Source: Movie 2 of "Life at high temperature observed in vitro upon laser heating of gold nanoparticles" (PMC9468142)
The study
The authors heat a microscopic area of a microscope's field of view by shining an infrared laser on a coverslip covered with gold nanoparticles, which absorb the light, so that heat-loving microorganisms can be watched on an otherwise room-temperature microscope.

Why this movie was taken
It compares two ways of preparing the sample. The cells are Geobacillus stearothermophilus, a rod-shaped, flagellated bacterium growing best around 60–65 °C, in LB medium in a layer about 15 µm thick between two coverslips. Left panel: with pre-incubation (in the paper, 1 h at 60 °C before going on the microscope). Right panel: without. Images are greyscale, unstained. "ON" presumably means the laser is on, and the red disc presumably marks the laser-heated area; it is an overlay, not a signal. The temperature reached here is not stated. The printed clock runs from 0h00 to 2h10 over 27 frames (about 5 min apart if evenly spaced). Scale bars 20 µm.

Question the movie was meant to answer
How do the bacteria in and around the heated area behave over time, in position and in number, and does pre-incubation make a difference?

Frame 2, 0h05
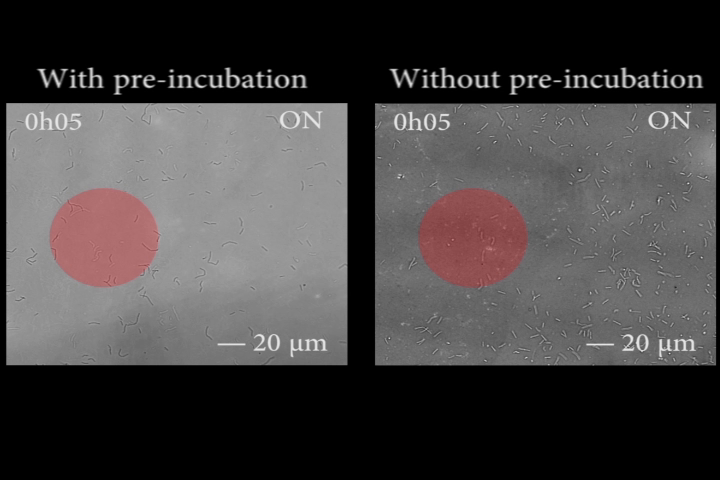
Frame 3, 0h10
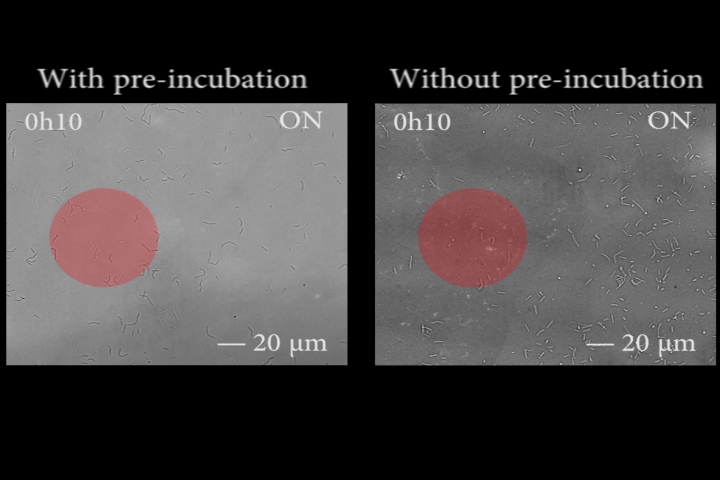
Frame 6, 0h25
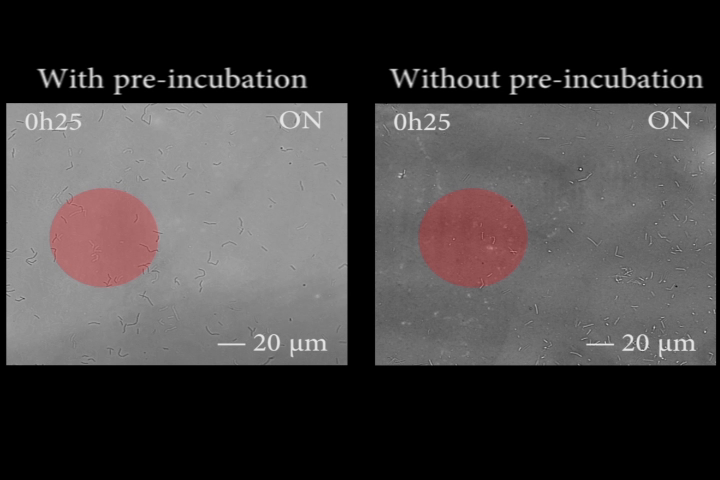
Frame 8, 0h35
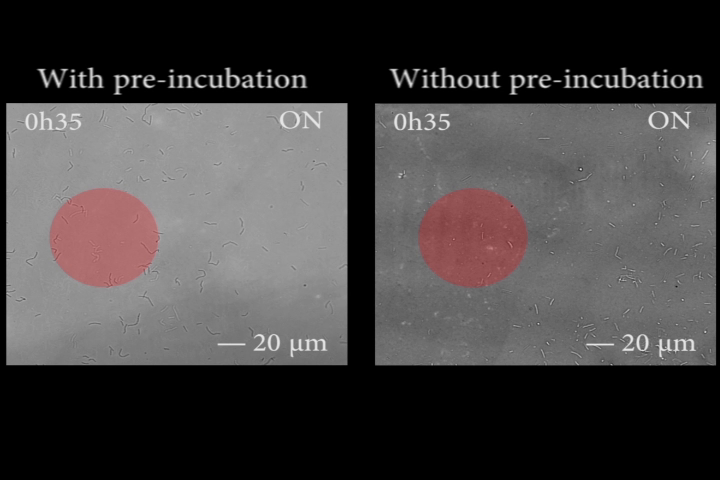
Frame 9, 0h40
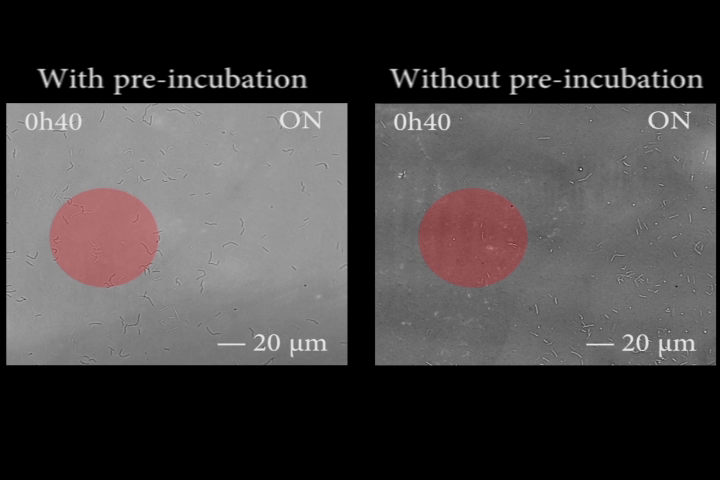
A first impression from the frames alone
Rods retained inside the disc do not grow without pre-incubation, while rods just outside the rim do. Seen: a short rod next to the fixed clump stays in place at roughly the same length from 0h05 to 2h10. Over the same time, rods just below and above the rim become chains of tens of µm. My earlier notes report that pre-incubated cells near the disc centre do grow. The summary said retained cells grow in both preparations, but for this panel that holds clearly only outside the rim. Inference: cells put straight from the cold into the hottest zone may be heat-damaged or arrested, while pre-warmed cells may have chaperones and membrane lipids already adjusted (acquired thermotolerance). Alternatives: the object is a dead cell or debris, or this panel's disc is hotter, since its temperature is not given.

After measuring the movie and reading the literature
Trapped rod near the hot centre stays short
In the sample that was not pre-warmed, one clear heat-loving bacterium (and two doubtful ones) stuck in the laser-heated disc did not grow in two hours while a pair in the same disc did, and the cause, perhaps simply a spot that is too hot or a dead cell, cannot be told from this movie.

What decides the matter cannot be measured here: Movie 2 carries no temperature map, no viability stain, and too few retained cells. Causes below are therefore untested.

The laser clears most bacteria from the disc in the sample that was not pre-incubated. Of four retained objects that I could follow, three show no elongation and one grows. Only one of the three is a clear rod. It lies about a fifth of the radius from the centre and has an area of 15 px at 0h05 and 10 px at 2h10, while the same measure sees chains outside the rim reach 35-55 px of skeleton. A smaller neighbour and a lower object also stay short, the last one fading. So part of the observation is real.

The general claim is not. A pair at about 0.7 of the radius, inside the disc, grows from about 8 to 15-18 px of skeleton and becomes two parallel rods, although a cruder measure gave no steady rise. The hooked cell touching the bright clump vanishes between 0h25 and 0h35, so two objects may have been joined. In the pre-incubated panel one tiny isolated object near the centre is equally inert.

The priming idea fares poorly. The inoculum was grown overnight at 60 °C, so the cells had been cooled but were no strangers to heat. Two simpler accounts compete. The centre may be too hot: an unshaped beam gives a Gaussian profile peaking near 70 °C, growth is fitted to stop at 66-67 °C, and a microcolony at 70 °C does not grow, as Movie 4 also shows by eye. Or the objects may be dead, dormant or debris.

Several facts cut against the hot centre. The lower object fails to grow near the rim. A group at 0.4 of the radius grows in the left panel. In Movie 1 cells at the very centre, mapped above 60 °C, grew in the first heating and dwindled only in the second. My annulus count in Movie 4 rose in its supposed centre, but its geometry was wrong and I discard it. I put the hot centre at about 40% and inert objects at 35%.

The paper reports the 40 min lag and the thermophoretic loss but not the fate of individual retained cells. Loss of growth at 70 °C is already in its supplement. Nothing beyond one clear rod and two doubtful objects remains new.

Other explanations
1. Dead, dormant, sporulating cells or debris, about 35%. For: few, faint, and a similar inert object sits in the pre-incubated panel (1 seen). Against: A is rod-shaped and of bacterial size. Test needed: viability stain; not available.
2. Long or variable lag, about 10%. For: the paper gives about 40 min lag without pre-incubation, and growth in this panel appears late. Against: A is still short at 2h10, about 85 min past that lag.
3. Pre-incubation gives acquired thermotolerance, about 7%. For: central groups grow in Movie 2 left and in Movie 1's first heating. Against: pair D grows in the non-pre-incubated disc, and the inoculum was grown overnight at 60 °C (Methods), so the cells were cooled, not heat-naive. Tests needed: matched temperature maps, many cells, protein-synthesis block; none available.
4. Oxygen shortage far from the hole (Fig. S2): unlikely as sole cause, because cells tens of µm away grow.
5. Focus or overlay hiding growth: rejected for A, which is resolved before and after the focus change at f19-f20; possible for C and partly B. Rivals 4, 5 and others share the remaining 8%.

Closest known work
Nearest, and the only paper opened: PMC9468142 (source). Same: species, device, and loss of growth at 70 °C beside growth at 50-65 °C. Differs: not linked to pre-incubation or to retained single cells in Movie 2. What is left as new: only that one clear rod and two doubtful objects did not elongate in a disc where a pair did; no mechanism.
Seen only as search results, not opened: PMC6420633 (temperature shaping; unshaped spots are Gaussian), PMC12967825 (heat resistance of G. stearothermophilus by evolution and engineering), PMC10653856 (heat-shock response in Sulfolobus acidocaldarius), PMC12642563 (arresters and recoverers in yeast). Searches cover titles and abstracts of open papers only and found no single-cell test of one-hour pre-warming in Geobacillus.

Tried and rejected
Major-axis lengths and half-maximum profiles were unstable under the overlay; a check did not show D's growth as a steady rise. Texture counts for D rose from 95 to 157-175 px, but a nominally blank region also rose (97 to 111-121), so they are weak; they fell for the pre-incubated upper-left cells (89 to 69 px). Movie 4 annulus counts rose in the ring I had labelled central (1248 to 2971 px), opposite to my reading, but the box included the colour bars (x 92-959), so centre and radii were wrong; discarded, leaving only visual reading and Fig. S8. Scale-bar detection failed. Rod B's skeleton length merged a neighbour. Drift and duplicate frames do not explain the result.

